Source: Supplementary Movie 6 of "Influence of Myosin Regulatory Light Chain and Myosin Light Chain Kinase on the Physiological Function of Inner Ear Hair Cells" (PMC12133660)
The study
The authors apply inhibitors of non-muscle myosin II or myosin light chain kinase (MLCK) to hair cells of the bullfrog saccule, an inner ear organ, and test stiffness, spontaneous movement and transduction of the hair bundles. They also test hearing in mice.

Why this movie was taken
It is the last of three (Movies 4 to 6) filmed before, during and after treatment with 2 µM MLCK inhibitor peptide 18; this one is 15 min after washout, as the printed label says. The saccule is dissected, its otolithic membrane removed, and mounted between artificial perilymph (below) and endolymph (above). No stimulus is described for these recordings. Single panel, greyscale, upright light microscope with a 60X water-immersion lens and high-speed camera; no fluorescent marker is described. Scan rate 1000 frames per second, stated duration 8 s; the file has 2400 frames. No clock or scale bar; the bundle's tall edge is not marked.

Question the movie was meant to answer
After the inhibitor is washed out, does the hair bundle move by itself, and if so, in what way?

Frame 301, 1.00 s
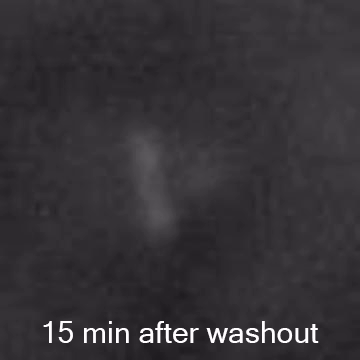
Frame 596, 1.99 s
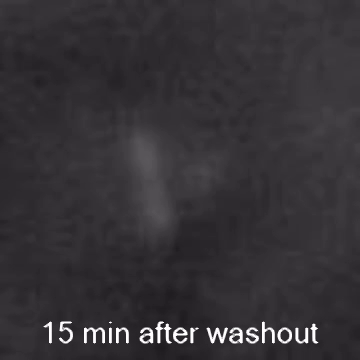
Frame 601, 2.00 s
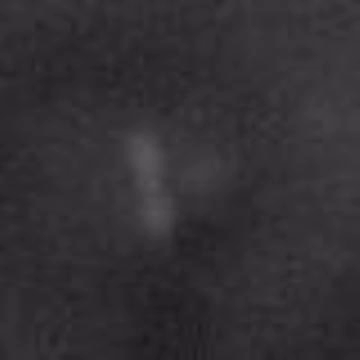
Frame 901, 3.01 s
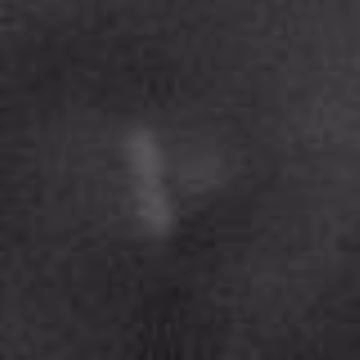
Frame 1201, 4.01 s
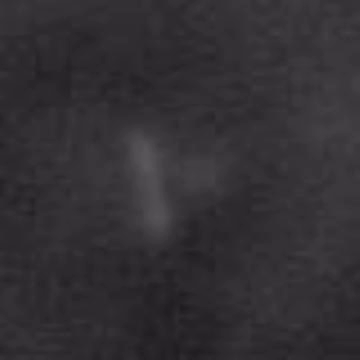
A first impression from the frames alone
In the regular half, a short bulb-side stay is followed by a long away stay, so jumps toward the bulb keep time. From the noted jump and return times, ten bulb-side stays last about 0.08-0.19 s, and the away stay that follows compensates (for example 0.08 then 0.21 s, 0.10 then 0.19 s, 0.19 then 0.14 s). The correlation of these ten pairs is about -0.9, while the full cycle stays near 0.31 s. In seven pairs that the notes allow after 4.9 s the compensation is absent. A simple relaxation oscillator that restarts its clock at each fall would not compensate. It suggests that a slower variable, such as calcium, motor state or a membrane-potential oscillation, times the jump toward the bulb whatever the moment of return. That is a guess. The caution is serious: any error in a return time shortens one dwell and lengthens the other, and the slow creep makes returns hard to date.

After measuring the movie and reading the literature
Short stays, long waits: real but brief
In one recording, for ten beats in a row (of 27), a rocking sensory hair bundle followed short stays on one side with longer stays on the other, holding its beat near 0.31 s, but the pattern then stops, is absent from the other recordings, and may be chance.

A frog saccular hair bundle left alone flips between two positions. In the usual account, tension motors slip while channels are open and climb while they are closed, and each flip resets the process. The first reader saw that, in the regular early part of the washout movie, a short stay on the bulb side was followed by a long stay away, so that jumps toward the bulb kept time.

The pattern is in the pixels, in 10 of the 27 complete cycles. Displacement was measured in every decoded frame; the same method gives a flat trace in drug-blocked Movie 5. From 0.94 to 4.04 s the correlation between a bulb stay and the next away stay is -0.88, and cycle length varies by 17 ms where independent stays would give 40 ms. The obvious worry, that misdating a return shortens one stay and lengthens the next, fails: two separately tracked halves of the bundle agree to 5 to 6 ms and crossing them leaves -0.88. About 25 ms would be needed. A 30.5 Hz shake is present but the flips ignore its phase, and subtracting background motion leaves -0.82.

Several results go against it. One more cycle, a small incomplete excursion, takes the correlation to -0.23. Later cycles give +0.31 and the whole movie +0.21. None of the three testable other movies shows it. Allowing for window choice within the movie, p is about 0.004, but across four movies and both pairings it is 0.031 one-sided and 0.067 two-sided. A two-variable noisy motor model reaches this value by chance in 0 to 3% of runs.

The interpretation is only partly supported. The first reader is right that a process reset at each flip should not compensate, and the model agrees. But compensation is partial, slope -0.60, and the direct clock tests are not significant. Movie 4 has a different dependence, long away then short bulb, -0.61, but it weakens to -0.43 after background subtraction. Chance with selection (0.50) is slightly likelier than real temporary memory (0.40). Calcium, motor state and voltage are untested.

The source paper shows traces and reports no dwell analysis; Fig. S4C could not be displayed. The nearest paper, PMC5820366, used rise intervals to argue for more than two variables. A long full-rate recording with membrane potential would decide it.

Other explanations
1. Chance and selection. Choosing the most regular stretch favours a negative correlation, because cycle variance contains twice the covariance. For: shuffled data give a median of -0.12 to -0.34 in their own most regular window; search-wide p 0.031/0.067; one further cycle takes r to -0.23; the motor model reaches -0.88 in some window in 0 to 3% of 27-cycle runs. Against: within this movie p is 0.003 to 0.008. Probability 0.50.

2. Return-time reading error. Against: 4 to 5 ms error per half, cross-half r unchanged, thresholds agree; 20 to 25 ms would be needed. Probability 0.03.

3. Preparation vibration or whole-image motion. For: a 30.5 Hz line is in background and bundle; in Movie 4 the background follows the bundle; in Movie 6 the far background alone gives -0.73, but in only 7 dated cycles, with events sought near the bundle's own times, so it is not independent. Against: in Movie 6 flips show no phase preference (vector strength 0.04 to 0.17), bulb stays are not spaced at that period, background-subtracted r is -0.82, and far-background correlation with the bundle is 0.26. In Movie 4 the bundle-band phase test was positive (0.35 and 0.46, p 0.018 and 0.001) but the background phase test was not; probably its own steep edges, unproven. Probability 0.07.

4. Two-variable relaxation with noise: mean correlation zero in five untuned parameter sets, none fitted to this cell. Counted in rival 1.

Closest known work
Nearest: PMC5820366 (opened by keyword), Chaotic Dynamics of Inner Ear Hair Cells. Same: spontaneous hair-bundle oscillation, return maps of successive rise-to-rise intervals, and the conclusion that two-variable models are insufficient (three to six variables). Differs: whole intervals only, a structureless cloud without stimulus, no split into bulb and away stays in the passages read. What would be left as new: a negative bulb-to-away dwell dependence in one spell of one bundle.

PMC3265390 (opened by keyword): voltage model of bullfrog saccular hair cells; suggests voltage oscillations could regularise bundle oscillation. Same: proposed clock. Differs: model, no dwell pairs.

PMC3591416 (opened by keyword): two adaptation time scales after overstimulation, calcium suggested for the slower. No dwell pairing in the passages read.

PMC4634766 (opened by keyword): instantaneous period and regularity of single and coupled bundles. No dwell pairing in the passages read.

PMC5156917 (opened by keyword): mode-locking of noisy bundles. No dwell pairing in the passages read.

PMC3403535 and PMC11494480: openings only. Work outside the open collection could not be searched, so absence in print is weakly tested.

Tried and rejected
Whole-field principal component: dominated by noise in Movies 4 and 6; replaced by local regression, which shows swings in Movies 1 to 4 and 6 and a flat trace in Movie 5. Reading error: rejected. Quantisation by the 30.5 Hz shake: rejected for Movie 6. Strict clock: not supported (slope -0.60; p 0.12 and 0.23). Whole-movie compensation: rejected (r +0.21). Shared by Movies 1, 3 and 4: rejected. Background motion producing the Movie 6 pattern: not supported (r -0.82 after subtraction). Using Movie 4 as firm support: withdrawn, since its away-to-bulb r falls from -0.61 to -0.43 after subtraction and its background follows the bundle. Duplicate frames: none exact among those kept, but the true exposure spacing is not known. Not runnable: full-rate trace, membrane potential recording or clamp.

